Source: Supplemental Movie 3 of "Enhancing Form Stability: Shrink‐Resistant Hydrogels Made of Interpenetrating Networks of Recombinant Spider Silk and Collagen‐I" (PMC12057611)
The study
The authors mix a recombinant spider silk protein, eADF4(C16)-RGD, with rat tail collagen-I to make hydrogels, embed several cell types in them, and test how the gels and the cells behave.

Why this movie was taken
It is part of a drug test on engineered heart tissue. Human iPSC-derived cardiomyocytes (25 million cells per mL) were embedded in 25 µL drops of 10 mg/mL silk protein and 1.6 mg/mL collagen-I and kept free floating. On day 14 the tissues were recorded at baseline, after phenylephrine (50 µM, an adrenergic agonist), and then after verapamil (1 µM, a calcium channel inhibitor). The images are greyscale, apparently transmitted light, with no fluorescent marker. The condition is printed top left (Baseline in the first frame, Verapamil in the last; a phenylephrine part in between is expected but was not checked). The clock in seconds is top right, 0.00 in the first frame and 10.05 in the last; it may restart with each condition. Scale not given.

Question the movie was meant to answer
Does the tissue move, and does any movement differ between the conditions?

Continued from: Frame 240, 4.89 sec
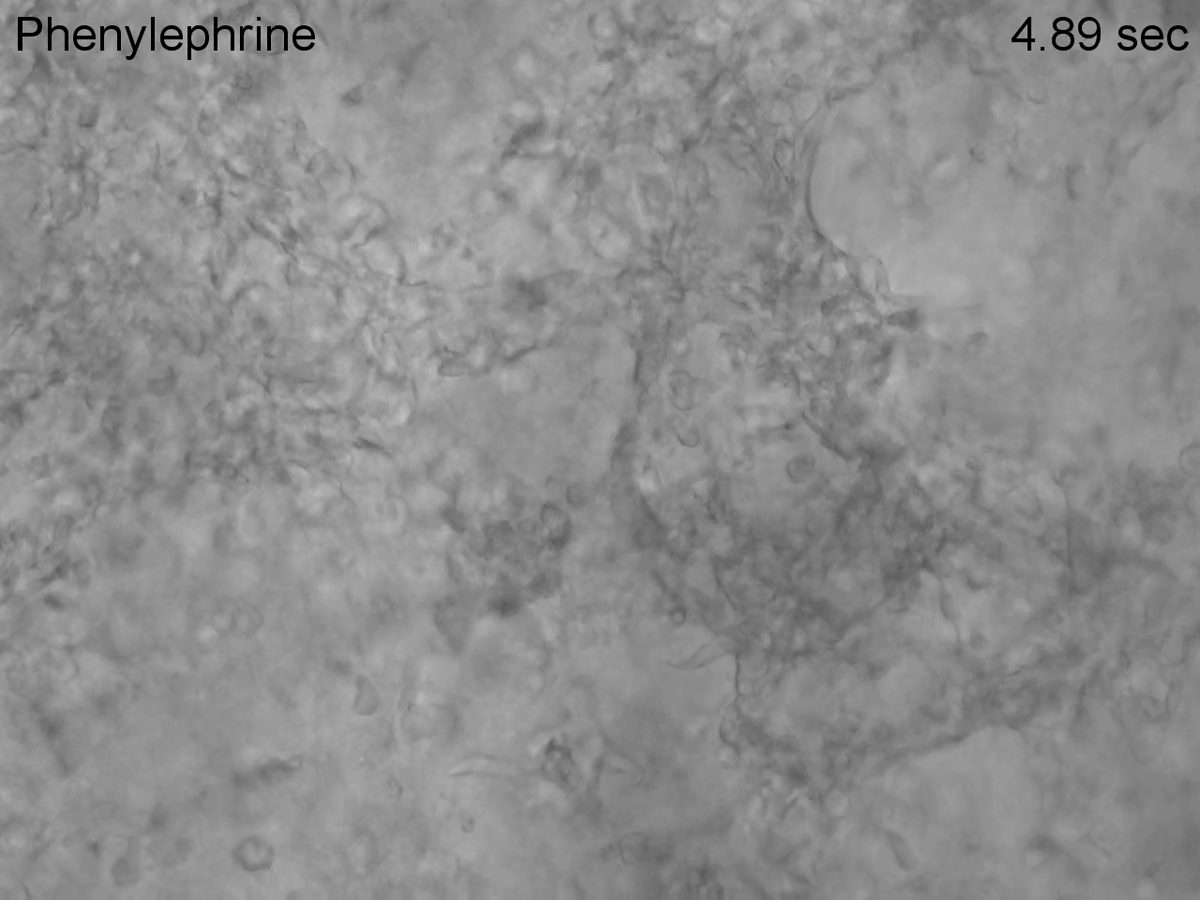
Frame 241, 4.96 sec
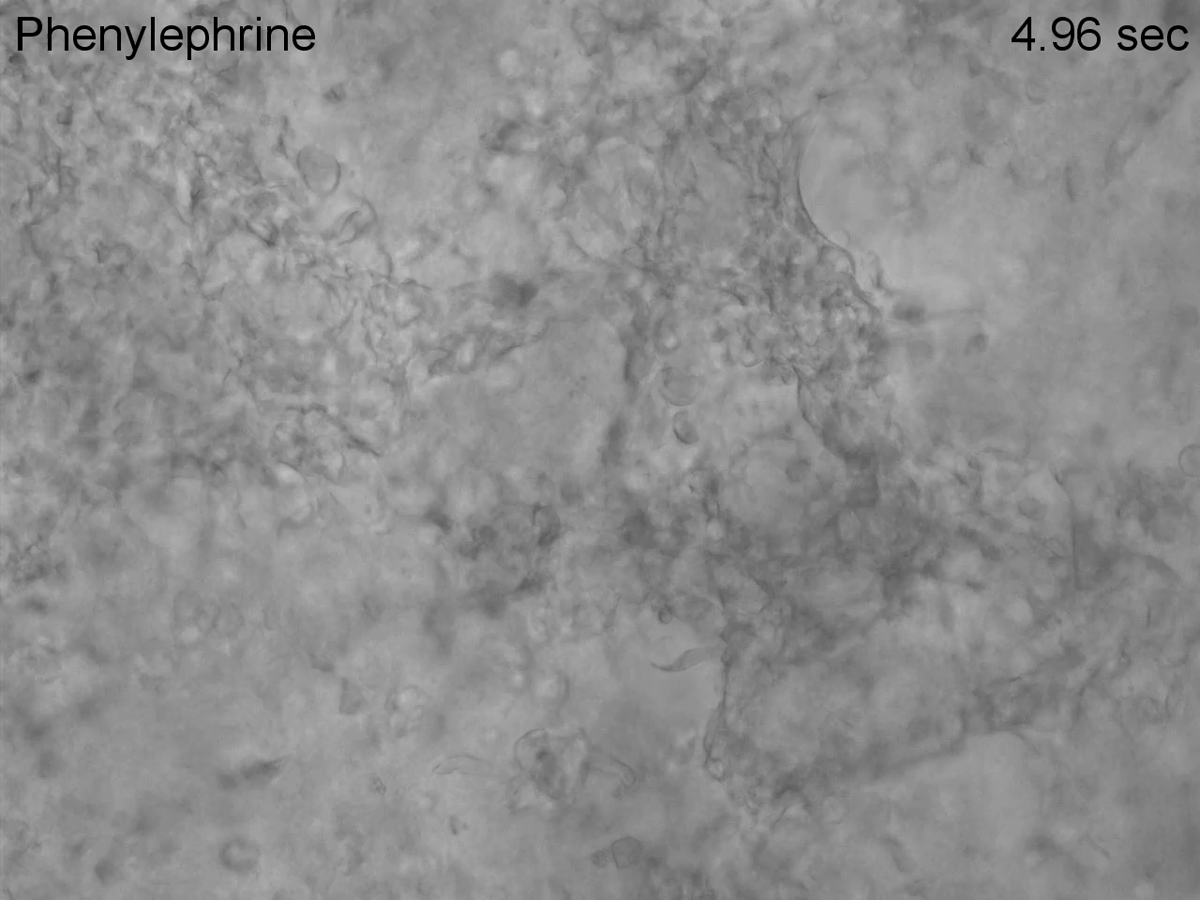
The cardiomyocytes are well into relaxing from their third beat: by 4.96 seconds about two-thirds of the pull has been undone. The dense cluster and the loose cells below it moved outward farthest, the central strands about two-thirds to three-quarters as far, and the far side barely moved, so the tissue between them lengthened. This is the gradient seen at 3.02 seconds, which argues against drift. Round and curved cells at the cluster's margin came into sharper focus, while part of the central strand blurred, so the recoil also carries tissue through depth. The recording steps unevenly at this moment, so its recoil speed cannot be compared with the earlier beat.

Recoil began at about 2.9 seconds in the second beat and about 4.85 here, about 1.9 seconds later. The relaxation phase therefore keeps the same pace as the contractions, supporting roughly 31–33 beats per minute. Falling calcium is probably letting cross-bridges detach while stretched gel pulls the cells back, and the repeated path suggests that their attachments store and return strain consistently. Faster calcium uptake under phenylephrine remains possible, but this single step cannot show it.

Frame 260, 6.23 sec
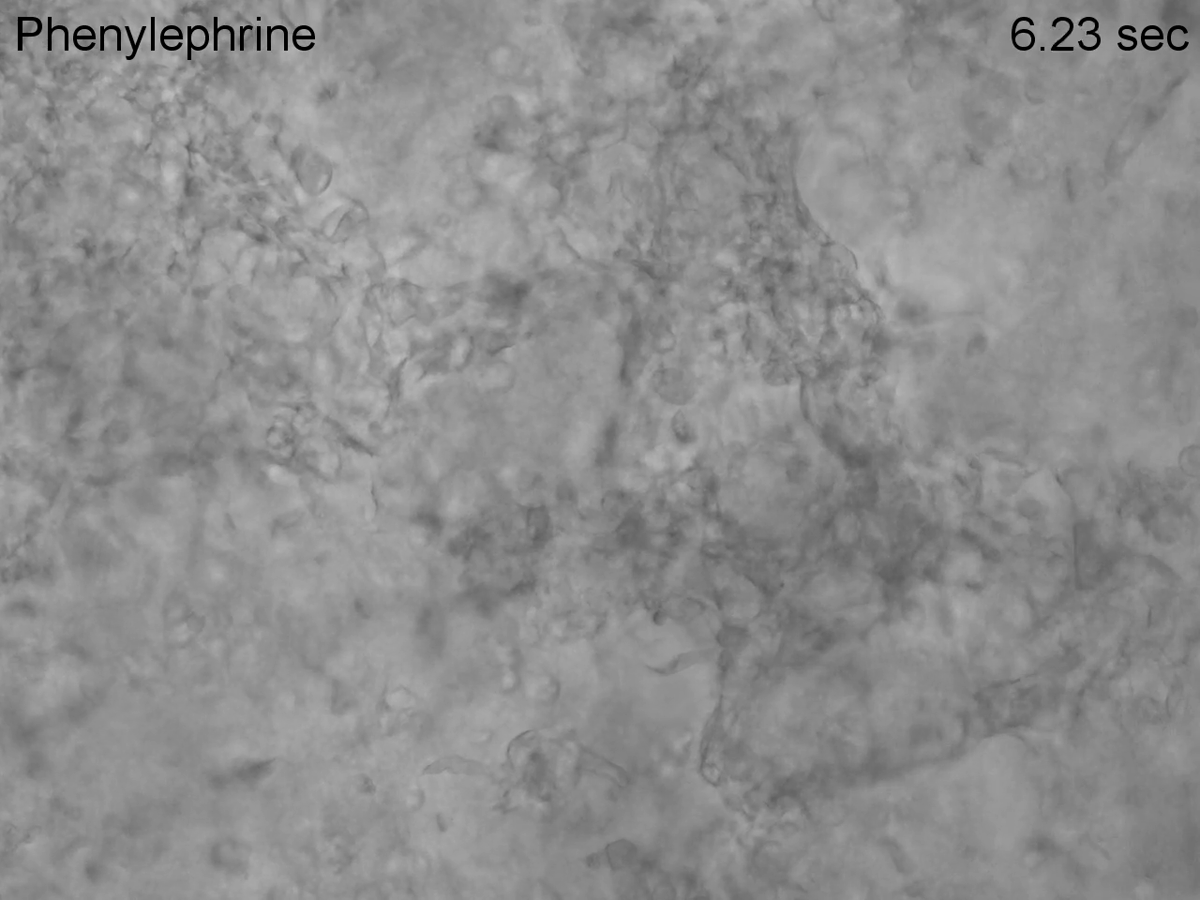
The cardiomyocytes finish relaxing from the third beat and then rest, confirming the recoil inferred at 4.96 seconds. Some 85% of the return is over by 5.16, with slow settling to about 5.8. The loose cells below the dense cluster move outward farthest and the far side hardly shifts. Rounded cells at the cluster's lower margin come into focus as it returns through depth. The fast-then-slow course would fit rapid cross-bridge detachment as calcium falls, followed by viscous settling of cells and gel, though neither calcium nor stiffness was measured.

From about 5.8 to 6.23 seconds the tissue holds its resting shape, so no lasting shortening is building up between beats at this faster pace. The cells are presumably clearing the last calcium and drifting toward threshold. Since the third beat began at about 4.3, a cycle of 1.8–2.0 seconds would place the next at about 6.1 to 6.3 seconds; with none by 6.23, this cycle is at the long end of that range.

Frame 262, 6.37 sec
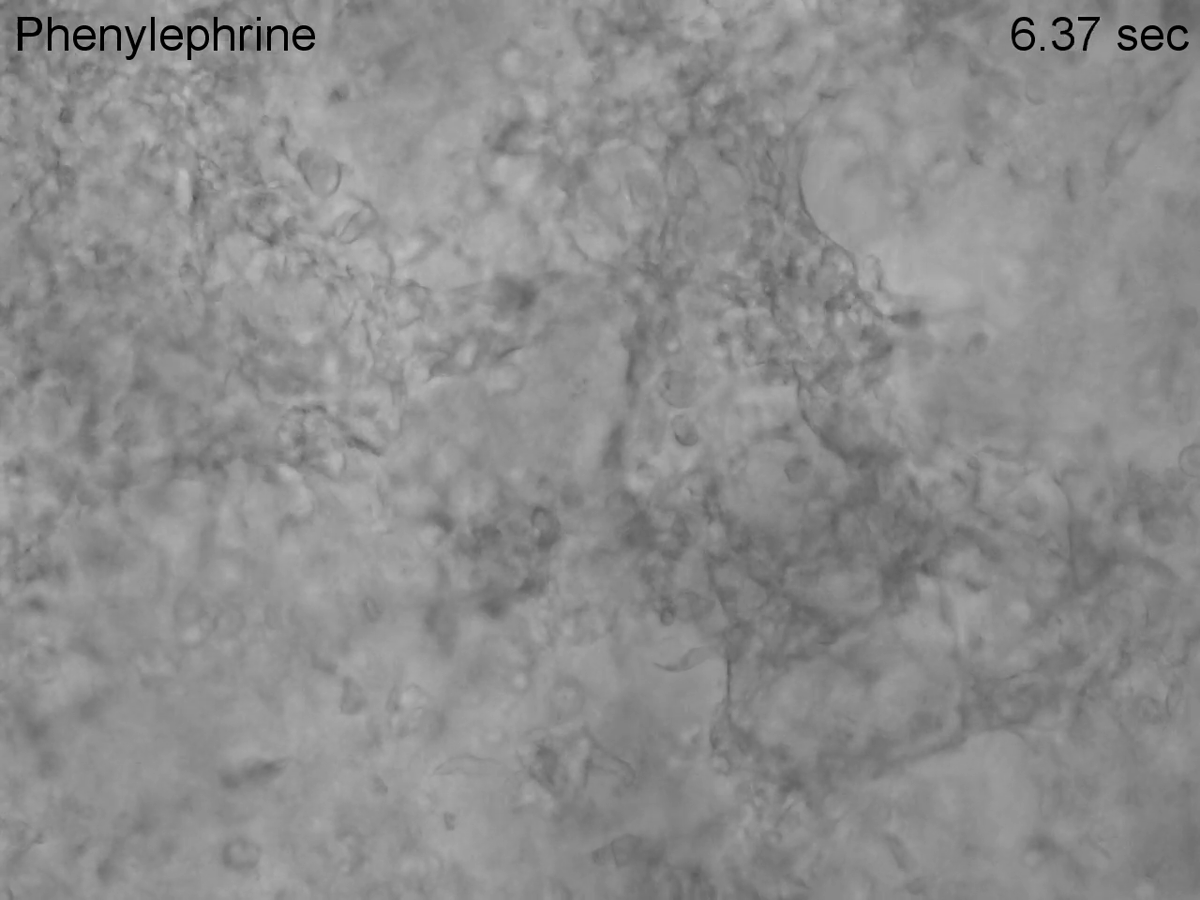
The cardiomyocytes start their fourth phenylephrine beat, having stayed at rest through 6.30 seconds and then pulled inward by 6.37. The dense cluster's lower margin and the loose cells below it move toward the central strands, the strands shift about two-thirds as far and the far side hardly moves, so the tissue between them shortens. Fine cell outlines in the cluster blur as it moves through depth.

This onset comes about 2.0 seconds after the third beat began, a third interval after ones of about 1.8 and 1.9 seconds. Together they support roughly 31 beats per minute and a fairly regular rhythm.

The cluster and strands move within the same step, probably because gap-junction spread of the action potential is faster than this sampling, with calcium entry and release then engaging sarcomeres nearly together. Passive dragging through the gel could also contribute. Their joint start matches the onset at 2.41 seconds and gives no support for staggered activation, though a delay below about 0.1 seconds would be missed.

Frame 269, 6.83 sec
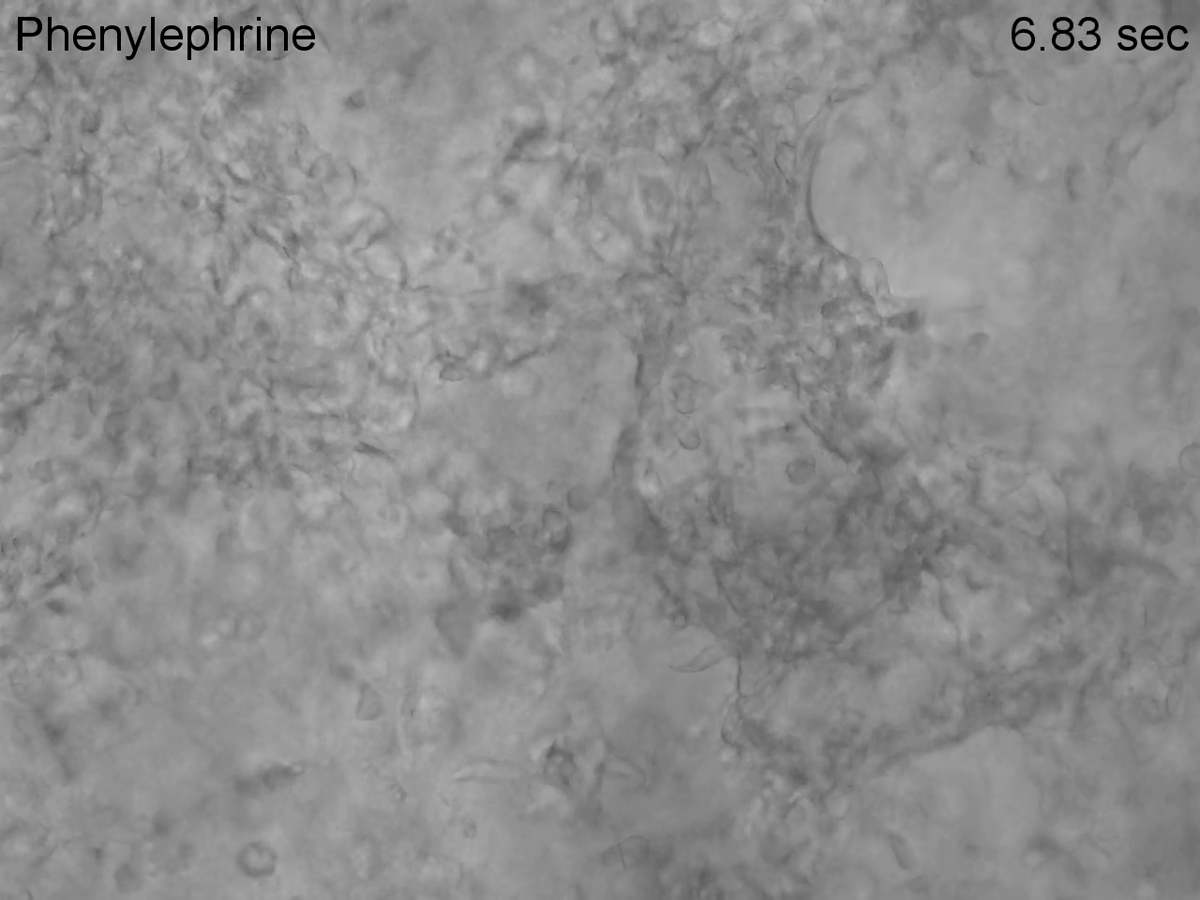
The cardiomyocytes complete the shortening phase of their fourth beat, hold it briefly and begin to let go. The dense cluster and the loose cells below it keep moving toward the central strands from 6.37 seconds, slow after 6.6, are most drawn in at 6.70–6.77, and have slipped back by about a tenth at 6.83. The central strands travel about two-thirds as far as the loose cells and the far side stays almost fixed, so the tissue between them shortens. Round cells at the cluster's lower margin leave focus while others come into view, so the pull also carries tissue through depth.

Shortening from onset to peak takes about 0.4 seconds, less than half the time needed at baseline. Movement probably stops when cross-bridge force is balanced by the stretched gel and attached cells. The tissue is therefore likely under tension at its brief standstill, until calcium falls low enough for release.

The first sign of recoil at 6.83 comes about 1.95 seconds after the last one began, so the beat remains on schedule.

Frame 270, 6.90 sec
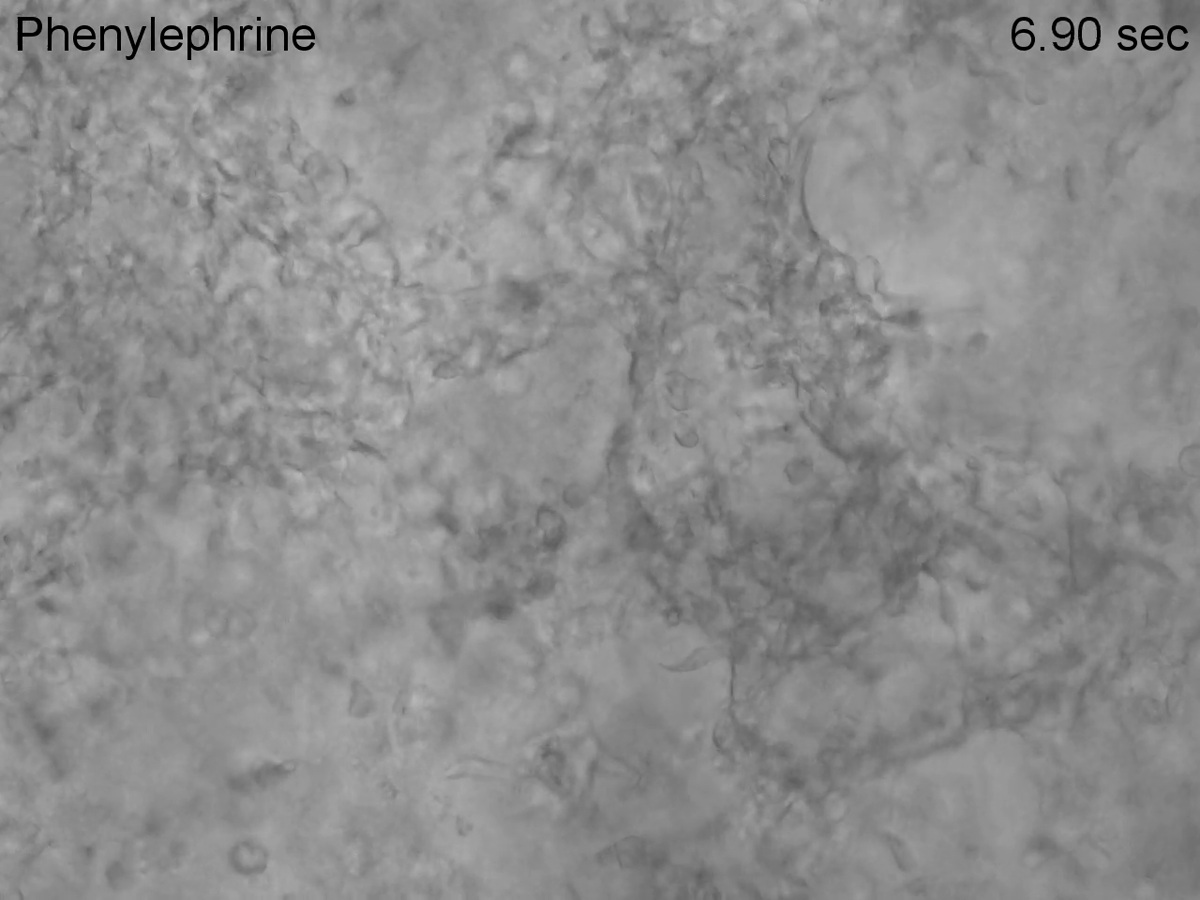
The cardiomyocytes are relaxing from their fourth beat. The recoil first seen at 6.83 seconds has undone about a third of the pull by 6.90: the loose cells below the dense cluster and the cluster's lower margin move outward, the central strands follow by about four-fifths as much, and the far side barely shifts. The tissue between them therefore lengthens, and curved cell outlines in the cluster sharpen as it returns through depth.

Recoil has now begun four times, at about 1.1, 2.9, 4.85 and 6.8 seconds. The intervals are about 1.8, 1.95 and 1.95 seconds, giving about 31 beats per minute with little variation. Such regularity would fit one dominant pacemaker group driving coupled neighbours, though its location is not visible.

Onset to recoil takes about 0.5 seconds in each beat, so the length of activation is as steady as its timing. Calcium has probably fallen enough for cross-bridges to detach, letting the stretched gel pull cells back; full return is not yet shown.

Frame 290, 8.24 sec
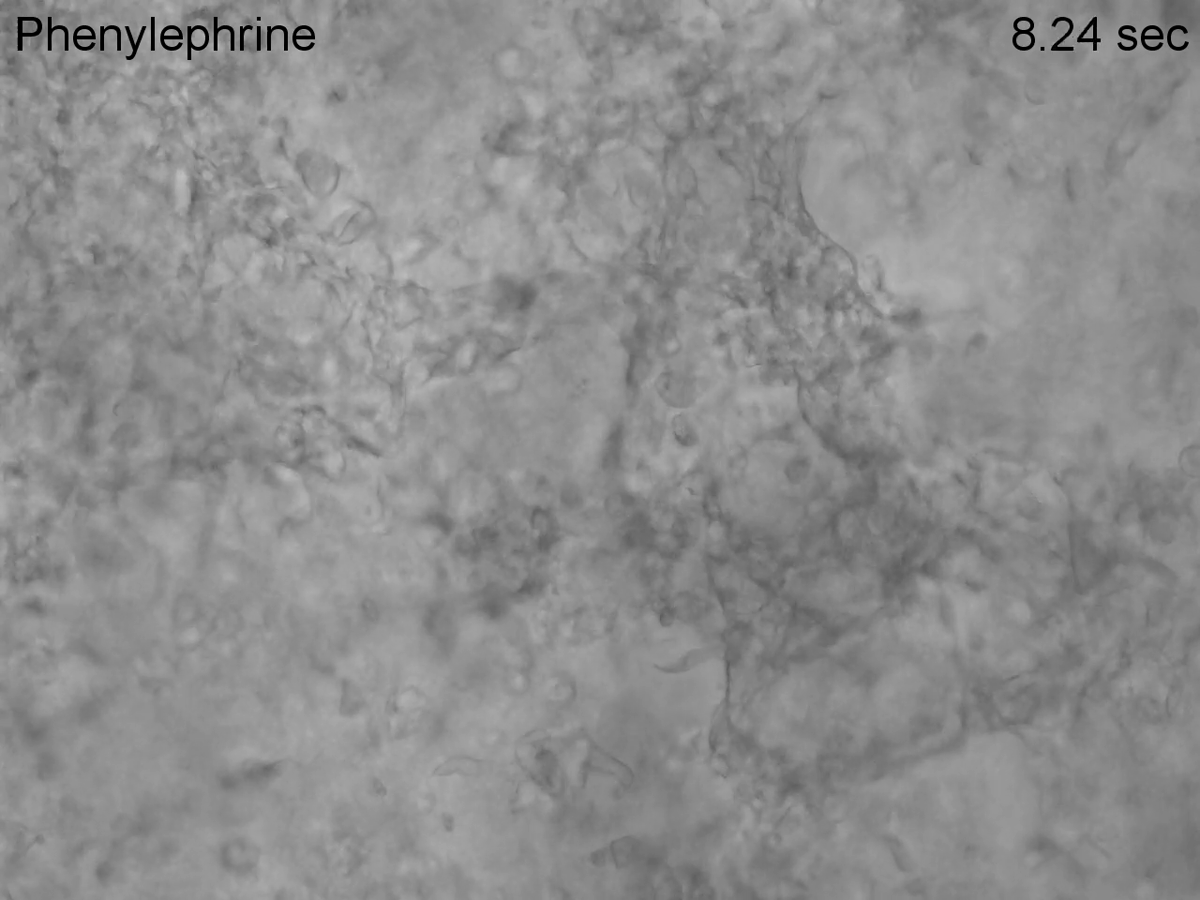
The cardiomyocytes complete the relaxation of their fourth beat, pause, and begin a fifth. The dense cluster has made about 85% of its return by 7.10 seconds, confirming the recoil inferred at 6.90, settles slowly to about 7.8, and then rests to 8.1. The pull starts near 8.15, and by 8.24 the cluster and the loose cells below it have covered about a quarter to a third of their usual path toward the central strands, while the cells at the lower margin are blurring. The central strands move less, the same gradient as at earlier onsets, so this is early shortening rather than drift.

First to fifth onset spans four cycles averaging 1.9 seconds, or about 32 beats per minute, with no beat missed. Each complete return suggests that the cells clear enough calcium to relax fully before firing again, so the faster pace has not produced obvious residual tension. The matrix also keeps recoiling without visible creep. Whether phenylephrine sets this pace still cannot be separated from the change of region.

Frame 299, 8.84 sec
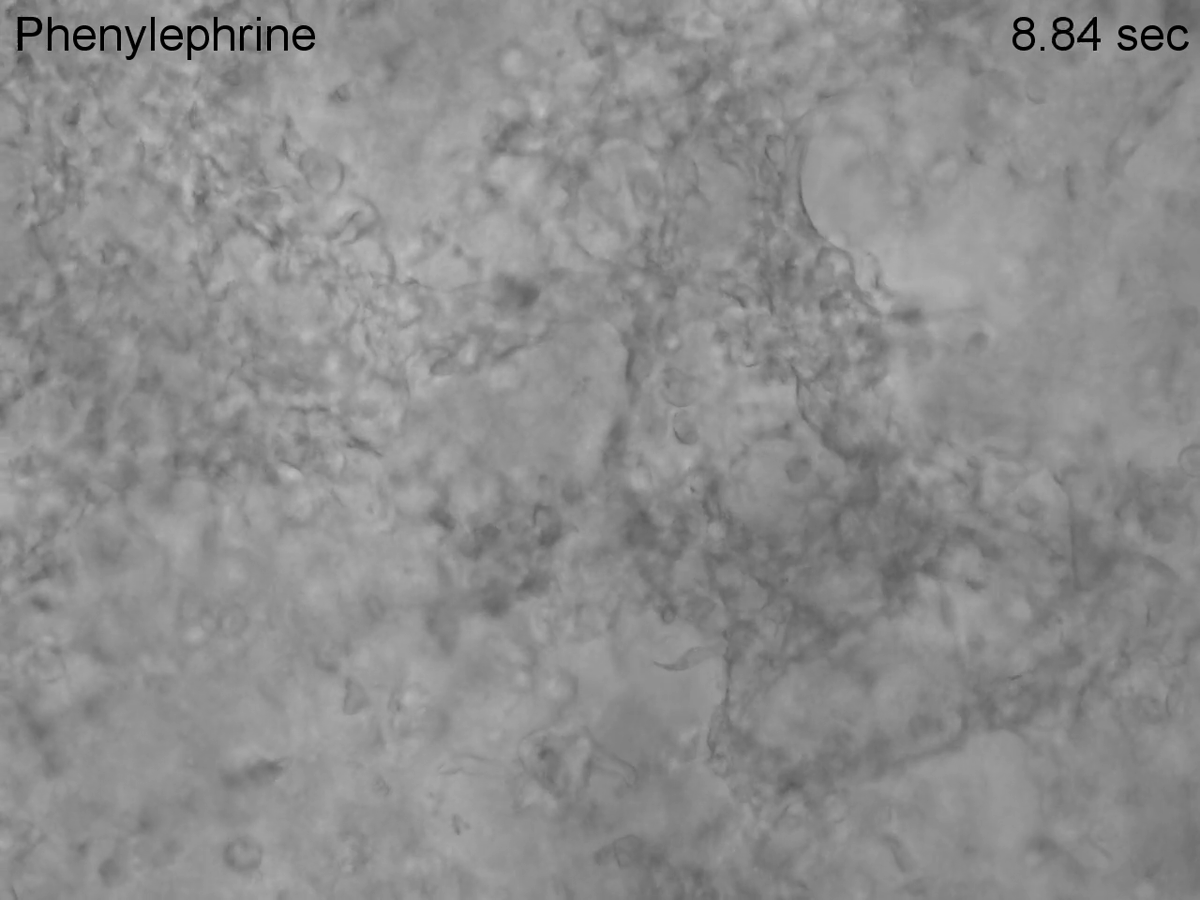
The cardiomyocytes run through most of their fifth beat and are half relaxed at its end. The pull under way at 8.24 seconds carries the dense cluster strongly toward the central strands by 8.38–8.44, reaches its height at 8.58–8.64 and starts to reverse at 8.71. By 8.84 the cluster and strands have undone more than half of it, although cells at the cluster's lower margin have not regained their resting focus. A momentary standstill at 8.31 is only a repeated image and says nothing about the cells.

The fifth beat therefore repeats the others: about 0.45 seconds of shortening, a very short hold, and recoil that begins about 0.55 seconds after onset. The abrupt pull after a pause fits a shared action potential triggering calcium entry and release across coupled cells. The hold probably reflects cross-bridge force balanced by stretched gel, with recoil following as calcium falls. Recoil starts about 1.9 seconds after the previous one, and peak displacement is within a few percent of every earlier beat, so both rhythm and contraction strength look steady, with no alternation between strong and weak beats.

